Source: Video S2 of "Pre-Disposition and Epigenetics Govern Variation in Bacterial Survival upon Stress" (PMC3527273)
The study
The authors grow micro-colonies from single, genetically identical E. coli cells under microfluidic control, expose them to a low, sub-inhibitory dose of the antibiotic streptomycin, which targets the ribosome and causes mistranslation, and follow growth and heat-shock reporter expression of each cell within its lineage.

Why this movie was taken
It is a representative micro-colony from the microfluidic experiments. MG1655-derived cells carry YFP under the ibpAB promoter (shown green), a reporter of the RpoH-driven heat-shock response. Cells grow at 37°C under a thin agarose pad fed with LB, then with LB plus 3 µg/ml streptomycin from about the fourth generation. The printed label gives the time and 'Strep -' or 'Strep +'. Thin reddish-purple lines around cells are probably the outlines from image segmentation; the paper does not say. Single panel, 63× objective; fluorescence was recorded every 3 min. The printed clock runs from 6 to 270 min. No scale bar.

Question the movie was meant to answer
How do reporter level and growth of individual cells in one clonal micro-colony compare before and after streptomycin is added, and is there any relation to lineage?

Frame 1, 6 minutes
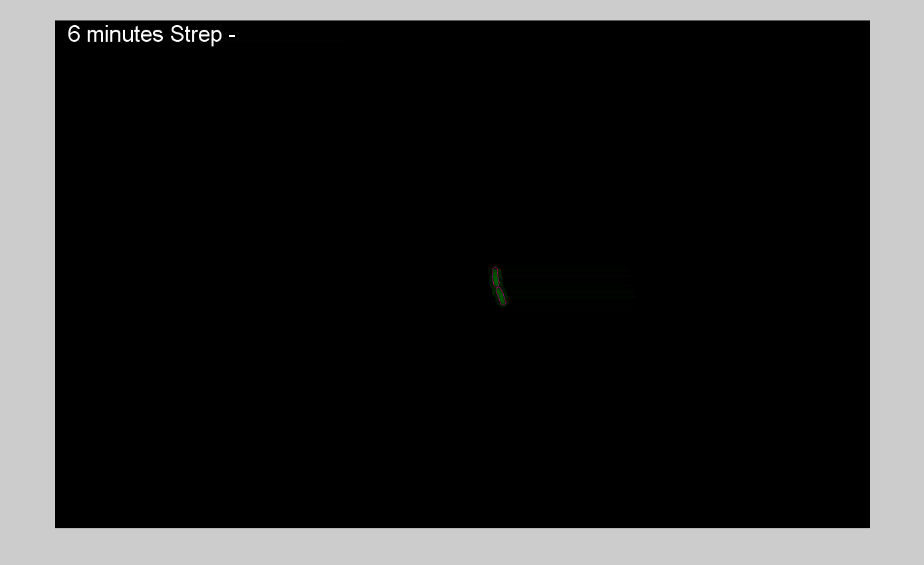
The system is a clone of *E. coli* at its founding, with two cells lying end to end, most likely sisters from a recent division whose touching ends are their new poles. At 37 °C in LB such cells normally double about every 20 to 30 minutes, so most of their effort goes into ribosomes and protein synthesis. From other work, the sigma factor RpoH is held low because the chaperones DnaK/DnaJ bind it and the protease FtsH degrades it. Misfolded proteins draw those chaperones away, freeing RpoH to switch on heat-shock genes, including *ibpAB*, whose small chaperones bind aggregates.

Streptomycin will test this loop by making the 30S ribosomal subunit misread codons, creating faulty proteins. At a sub-inhibitory dose, cells may differ in how they cope, and sisters may share or unequally inherit damage, since aggregates tend to collect at old poles.

For now the drug is absent ("Strep -"), and both cells show a similar, dim ibpAB-YFP signal spread through the cytoplasm, consistent with basal RpoH activity. Because YFP is probably stable, its level reflects past synthesis minus dilution by growth, so slower growth alone could later raise it. One frame cannot give the growth rate.

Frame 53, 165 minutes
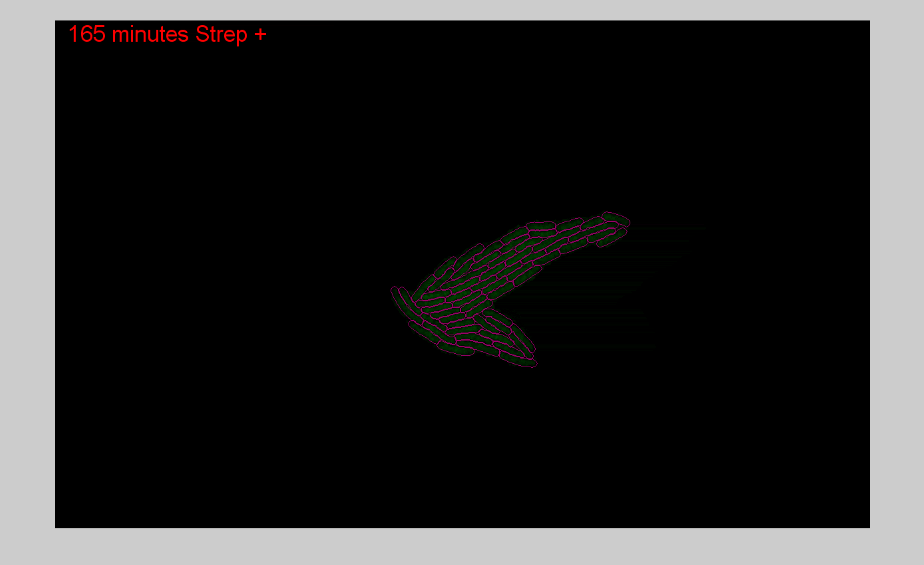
The clone leaves a slow start for steady exponential growth, and streptomycin arrives late in this interval: the label turns to "Strep +" at 135 minutes, when there are roughly 30 cells. The founders need 40 to 50 minutes per doubling at first, elongate and slide alongside each other, and stay two cells until 54 minutes. At 57 one has divided and its sister follows by 63, so cycles are only slightly out of step. From 84 to 165 minutes seven cells become about 60 and area doubles every 25 minutes, with no break when the drug arrives. The growing rods push on one another and their double file bends near where both founders divided, so each arm begins with descendants of both.

ibpAB-YFP falls from the first frames to about 130 minutes, as expected if inherited YFP is diluted while RpoH activity stays basal. It then turns up faintly from about 150 minutes. Edge cells rise too, and the spread between cells roughly doubles by 165, although no bright branch stands out. This would fit misread proteins beginning to load the chaperones about 15 minutes after the drug, but the signal is near the display's floor and crowding adds neighbours' light, so the onset is approximate.

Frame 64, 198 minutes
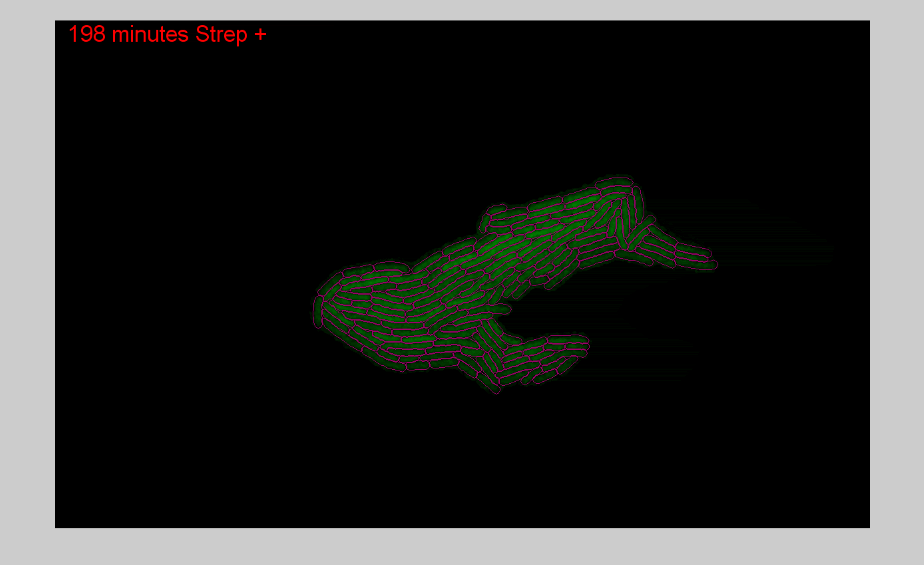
The clone builds its heat-shock response while still growing fast. ibpAB-YFP climbs almost continuously from 165 to 198 minutes, with no clear plateau: its displayed level nearly doubles, and the gap between the dimmest and brightest cells grows about 2.5-fold. The colony's area grows 2.6-fold in these 33 minutes, so doubling stays near 24 to 25 minutes, the same as before the drug. Since growth dilutes YFP, the rise must come mainly from faster synthesis, not from slowed dilution. Probably misread proteins now occupy enough DnaK/DnaJ to release RpoH, and the gradual slope reflects drug entry, damage build-up and YFP maturation.

The response is shared but uneven: streaks of brighter cells run through the middle of the long arm, while its tip, the short arm and edge cells are dimmer, with the colony's rim about a third below its interior at 198 minutes. End-to-end neighbours are often close kin, so lineage could contribute, but crowded interior cells also collect light from neighbours, and local conditions may differ.

Continued elongation buckles the long arm near its tip, turning cells there across its axis.

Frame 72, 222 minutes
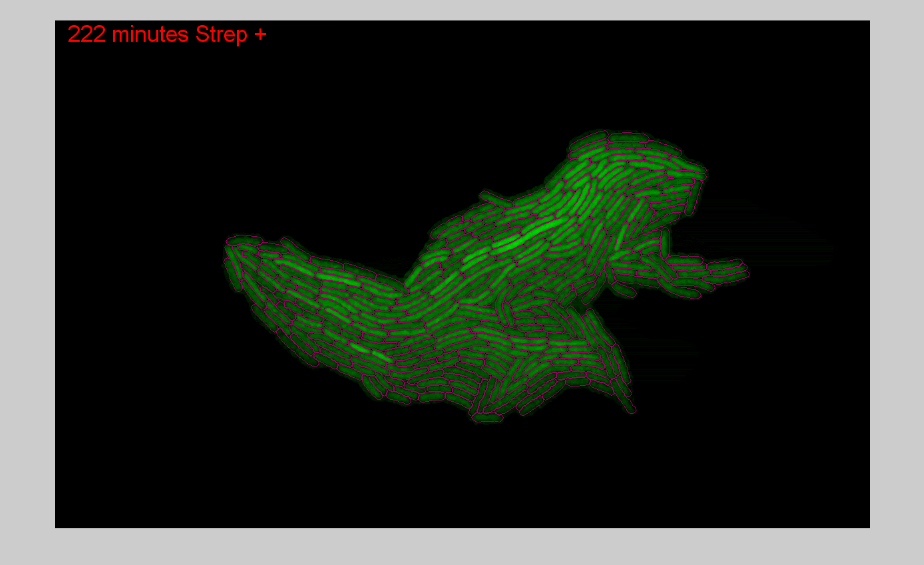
The clone deepens its heat-shock response while its growth begins to ease slightly. Area doubles about every 27 minutes from 198 to 219, against about 24.5 earlier, and ibpAB-YFP still rises in nearly every cell, so synthesis must be outpacing dilution. Misreading probably continues to load DnaK/DnaJ and keep RpoH free. The climb is gradual to 216 minutes. The jump at 219, partly lost by 222, shifts dim and bright cells by nearly the same amount, so it is probably mostly imaging. The gap between dim and bright cells, which such a shift leaves alone, widens smoothly instead.

Differences between cells therefore sharpen. A strongly bright file runs through the long arm, and in the lobe grown from the old vertex two bright cells lie end to end among dim neighbours. Scattered light cannot easily explain that pair, and they are sisters: a single bright rod, already standing out at 201 minutes, elongates to 207 and has divided by 210, both daughters staying bright. They share a history, whether inherited YFP, aggregates or sustained RpoH activity. Inheritance of the YFP itself would be enough.

Growing rods also fill the cleft between the arms.

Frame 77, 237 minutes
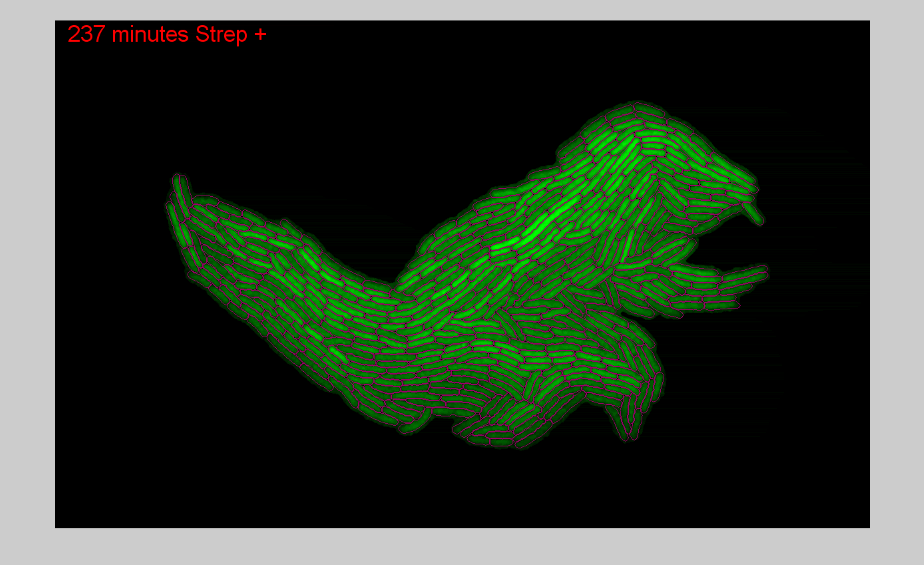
The clone keeps accumulating biomass, but more slowly than before. Colony area grows about 1.4-fold in 15 minutes, a doubling near 30 minutes against about 24.5 around the time the drug arrived. Drug burden, crowding or local nutrient supply could each explain this. ibpAB-YFP edges up to 228 minutes, steps up at 231 and stays high through 237. The step adds almost the same amount to dim and bright cells alike, so it is probably mainly imaging and not a burst of synthesis. The gap between dim and bright cells widens only slightly, which fits slow continued induction, probably because misread proteins keep chaperones occupied and RpoH active.

The bright file in the long arm persists as its cells grow and joins a broader zone of bright neighbours. Followed by their movement, the file's cells remain among the brightest in the colony, which fits relatives inheriting YFP or a shared stress state, although the kinship of the whole file was not traced. The bright sisters in the other lobe stand out less, partly because a uniform step lowers contrast and perhaps because neighbours are catching up. Outer and finger cells remain dimmer.

Growth pressure swings rods outward at the other lobe's tip.

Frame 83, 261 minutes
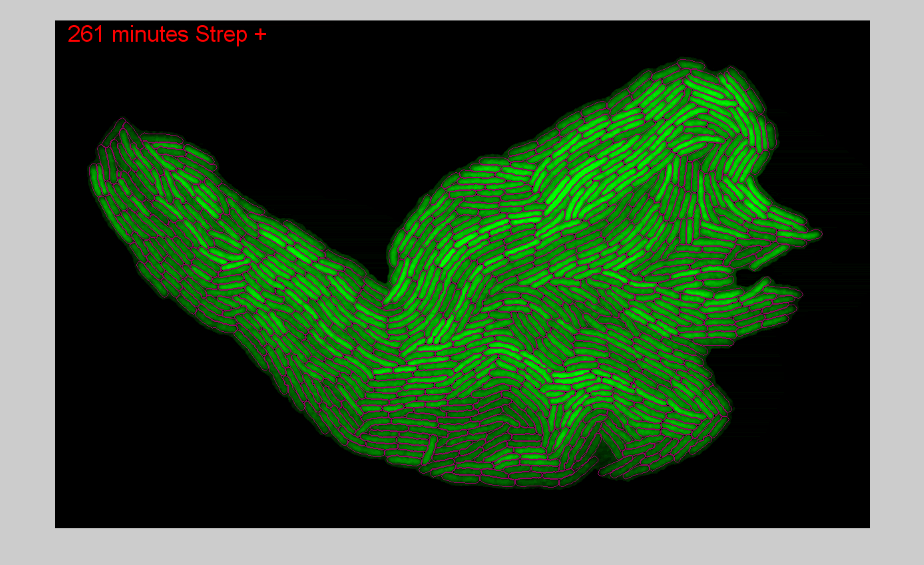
The clone keeps converting LB into biomass under streptomycin, at a reduced pace: colony area grows about 1.65-fold in 24 minutes, a doubling near 33 minutes. No frames cover 240 to 249. Across that gap ibpAB-YFP dims, then jumps at 258 and 261, but most of each change is shared almost equally by dim and bright cells, so the dip and recovery are probably largely imaging. Beneath them the gap between dim and bright cells widens modestly, so the brightest cells are probably still making YFP at least as fast as growth dilutes it.

Differences within the clone are more trustworthy. The bright file's territory stays bright and broadens as its cells grow and divide. Followed by their movement from 222 minutes, as far as the gap allows, its cells remain in roughly the brightest twentieth of the colony. A block in the lower lobe remains dim. This suits expression states inherited within families, though without full tracking kinship is unproven.

Growth pressure turns cells across the upper lobe's end, folds an outlying rod over the opposite lobe's tip and narrows the cleft between fingers. By 258 minutes it also closes a small notch beside the dim block, walling in a bright rod that had lain on the colony's edge.

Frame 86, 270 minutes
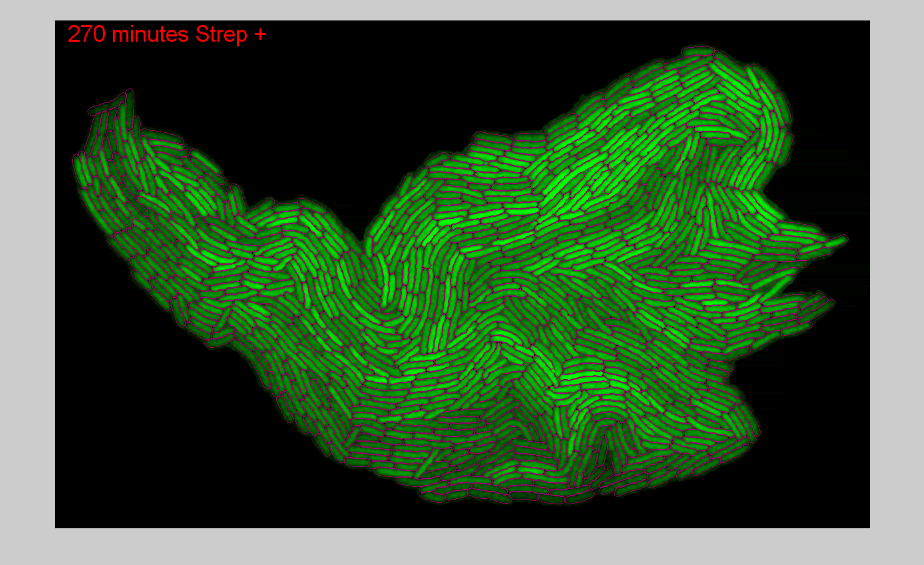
The clone reaches the end of the recording still growing and still unevenly stressed. Its area expands about 1.2-fold in nine minutes, a doubling near 35 minutes, so growth is clearly slower than the 24 to 25 minutes held until 198. Drug burden, crowding and nutrient supply remain possible causes. Mean ibpAB-YFP dips at 264 minutes and returns by 270, again as a shift shared by dim and bright cells, so there is no clear net induction. Synthesis is probably about balancing dilution.

Cell differences outlast these fluctuations: the upper lobe's bright territory stays bright and the lower block dim. Patches with more reporter expand somewhat less than dim ones, a weak trend that would fit a cost of stress, less dilution in slower cells, or compression. One bright rod persists across that block's dim neighbours. It was an edge rod enclosed when a notch closed, so it may belong to a different family, and its contrast favours a cell-borne state over present surroundings. Inherited YFP, aggregates or RpoH activity could explain the family-like patches, but only tracking could link them to lineage.

Elongation also compresses the lobe grown from the colony's old vertex. Its inner flank buckles outward, mostly between 264 and 267, bending files into an arch and tightening the notch, probably because friction and crowding resist sliding.

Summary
Streptomycin makes *E. coli* ribosomes misread codons. From other work, misfolded proteins occupy DnaK/DnaJ and release RpoH, which activates heat-shock genes. Here ibpAB-YFP reports that activity, as synthesis balanced against dilution by growth.

Two founders at 6 minutes started slowly, divided by 57–63 minutes, and then doubled about every 25 minutes. Their inherited YFP was diluted to a minimum near 130 minutes. The label turned to "Strep +" at 135 minutes, with roughly 30 cells. YFP crept up from about 150 minutes and climbed almost continuously to 198 while the colony still doubled every 24–25 minutes, so faster synthesis must explain the rise. Nearly all cells brightened by 222 minutes, but unequally, and bright and dim territories persisted to 270. Later colony-wide steps and dips (219, 231, 249–264 minutes) shift dim and bright cells almost equally and are probably mostly imaging; the gap between dim and bright cells widened more smoothly. Growth continued but slowed, to doublings of about 27 minutes by 219, 30 by 240 and 35 at the end. The misreading, chaperone and RpoH steps are inferred, not seen.

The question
The movie answers it partly. Reporter level falls before the drug, then rises and becomes far more unequal after it: the spread between dim and bright cells grows about fivefold from 165 to 261 minutes. A second microfluidic colony from the same study also falls or stays flat, then rises within about half an hour of the drug. Colony growth shows no change for the first hour of drug, then a clear slowing, but crowding and nutrient supply could cause it. Patches with more reporter expand slightly less than dim ones after 222 minutes; this trend is weak, regional rather than per cell, and open to compression effects. For lineage, one bright rod divides between 207 and 210 minutes into two bright sisters. The bright file, followed by movement from 222 minutes, remains among the brightest cells to the end, and a dim lower block stays dim at 249–270. These fit inherited states, but kinship across whole territories was not traced, and inherited YFP alone could do it. Without an untreated colony, colony age and crowding remain alternative causes of the rise.

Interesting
1. A single bright rod lies across the dim lower block at 258–270 minutes. It had lain on the colony's edge until a notch closed around it, so it may belong to a different family and have carried its expression state into new surroundings. I am fairly sure of the contrast and the enclosure, unsure of the cause; tilt of the trapped cell could add brightness. Test: track its ancestry and image IbpA-tagged aggregates alongside the promoter reporter.

2. Arm tips and edge cells are dimmer than the interior, by about a third at the rim at 198 minutes. Tip cells may share old-pole ancestry, or have better access to medium, but scattered light from neighbours could also contribute. Confidence in the cause is low. Test: compare with a constitutive fluorescent protein, and map pole age.

3. Growing files buckle into arches, most clearly along the inner flank of the lobe grown from the old vertex by 267–270 minutes, suggesting that growth stress builds up faster than rods can slide. I am confident of the buckling; whether compression alters growth or stress responses is a guess. Test: vary agarose stiffness or adhesion without drug, and compare the reporter in bent and straight files.

